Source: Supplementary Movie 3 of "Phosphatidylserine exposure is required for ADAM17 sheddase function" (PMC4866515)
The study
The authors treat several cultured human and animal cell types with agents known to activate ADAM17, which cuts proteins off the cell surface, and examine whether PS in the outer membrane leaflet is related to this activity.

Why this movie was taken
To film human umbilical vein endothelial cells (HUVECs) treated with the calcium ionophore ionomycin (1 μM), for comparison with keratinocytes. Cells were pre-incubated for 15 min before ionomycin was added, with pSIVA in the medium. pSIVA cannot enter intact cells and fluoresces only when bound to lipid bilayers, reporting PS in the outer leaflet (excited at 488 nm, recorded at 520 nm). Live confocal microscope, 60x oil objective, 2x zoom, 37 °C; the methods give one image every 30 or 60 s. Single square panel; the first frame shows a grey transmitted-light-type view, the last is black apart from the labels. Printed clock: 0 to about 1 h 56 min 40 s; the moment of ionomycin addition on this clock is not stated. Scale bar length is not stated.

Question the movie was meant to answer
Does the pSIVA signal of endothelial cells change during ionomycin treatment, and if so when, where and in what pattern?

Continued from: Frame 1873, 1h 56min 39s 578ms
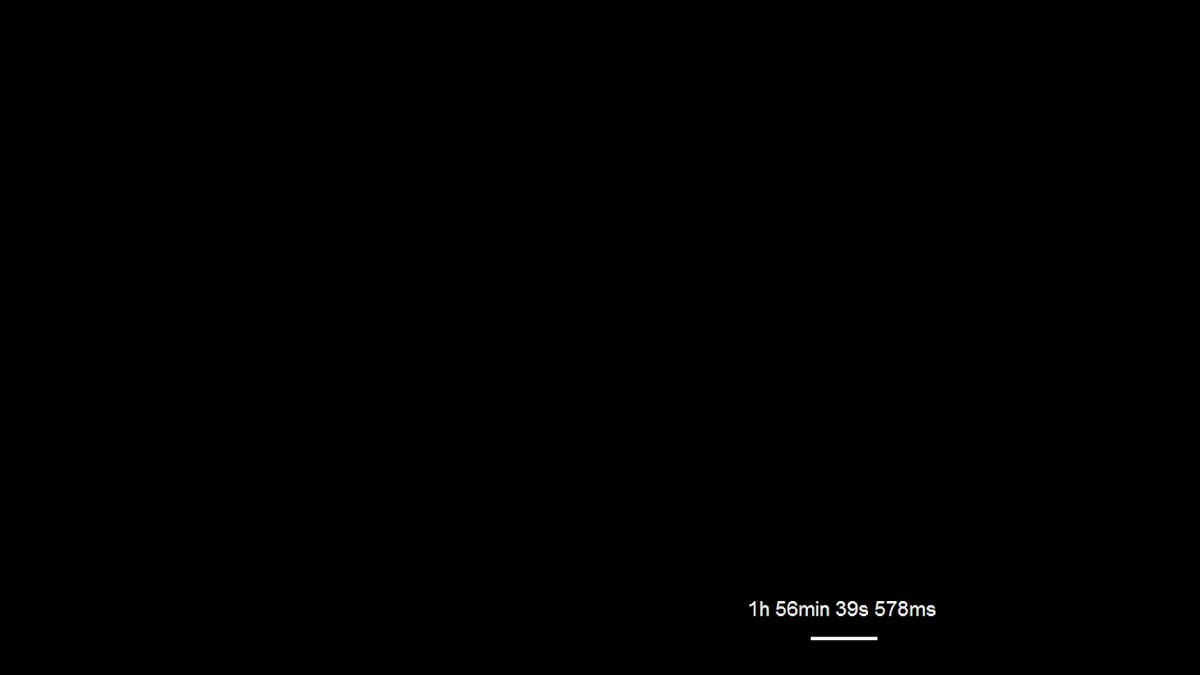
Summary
Resting cells generally keep PS in the inner leaflet; high calcium can activate scramblases and inhibit flippases. At 0 min, these endothelial cells are spread, with smooth oval nuclei and no recognisable pSIVA signal, and they show no lasting signal through 15 min. Between 14.5 and 15 min the whole field shifts and refocuses abruptly, and from about 16 min the cells round up, leave retraction fibres and gain pSIVA-positive specks, so ionomycin probably arrived near 15 min. Calcium-driven actomyosin contraction probably pulls the edges in.

By 20 to 25 min, clear blebs form, nuclei become coarse and PS-positive patches appear on several cells. These clusters grow to a peak at about 33 min, then fade at similar rates in different cells, halving about every six to eight minutes, while blebs enlarge. By 53 min the large lower cell is a nearly complete dome, probably swollen by ion and water entry. Fine pSIVA lines are already visible on the left-hand cells by 52 to 53 min; overall signal is lowest at about 62 to 67 min and then rises without pause from about 1 h 20 min to the last image at 1 h 56 min 34 s, when it is about twice the early peak although the cells are nearly static.

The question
Yes, the signal changes, in two phases. Compared with 0 and 15 min, pSIVA appears from about 16 min as scattered spots and marginal patches, prominent on several cells at 25 min and strongest at 33 min. These fade, and thin, broken outlines replace them, faint by 53 min, plain by 1 h 20 min and still brightening at the end. The outlines are uneven between cells and never fill the interiors. In the matching keratinocyte movie (Supplementary Movie 2), signal also stays low until 15 min and then spreads along cell outlines by about 18.5 min without fading to 45 min, so these endothelial cells respond more slowly and more patchily. That shared timing supports ionomycin at 15 min, but the clock does not state it, and with no untreated control ionomycin's role rests on timing. Bleaching, probe binding, focus and display settings limit comparison of intensities. The final black frame carries no cell information.

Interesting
1. PS exposure has two phases, patches and then outlines, and the second is the larger. Early local scrambling or shedding may give way to flippase failure. I am sure of the pattern but not of the cause; the parallel fading of separate cells leaves bleaching, probe loss or falling scramblase activity open. TMEM16F is a candidate because, in Jurkat T cells, ionomycin-driven PS exposure needs it, and continued ionophore then causes extensive membrane shedding [PMC6345885]. TMEM16F knockdown, ATP and calcium sensors, and focus-locked imaging with a second PS probe could test it.

2. Large blebs form without pSIVA signal, and some gain it much later, whereas others stay mostly unlabelled. Bleb membrane may initially keep its asymmetry or lack scramblases. The clearest case is a small bleb on the large lower cell: an inclusion crosses the cell margin at 61.5 min, is visibly enclosed by a thin, almost unlabelled bleb at 1 h 11 min, and that bleb is a nearly continuous PS-positive ring by 1 h 24 min. I am less sure for the big blebs, where thin membrane and focus matter. A general membrane dye with tagged TMEM16F, imaged in z-stacks, would help.

3. Contraction, blebbing and nuclear coarsening precede clear PS exposure in several cells, notably the central one. Calcium or ionic stress may act on cortex and chromatin independently of PS. I am moderately sure of the order. Calcium imaging with myosin or calpain inhibitors, plus DNA and membrane-integrity dyes, could separate these routes.

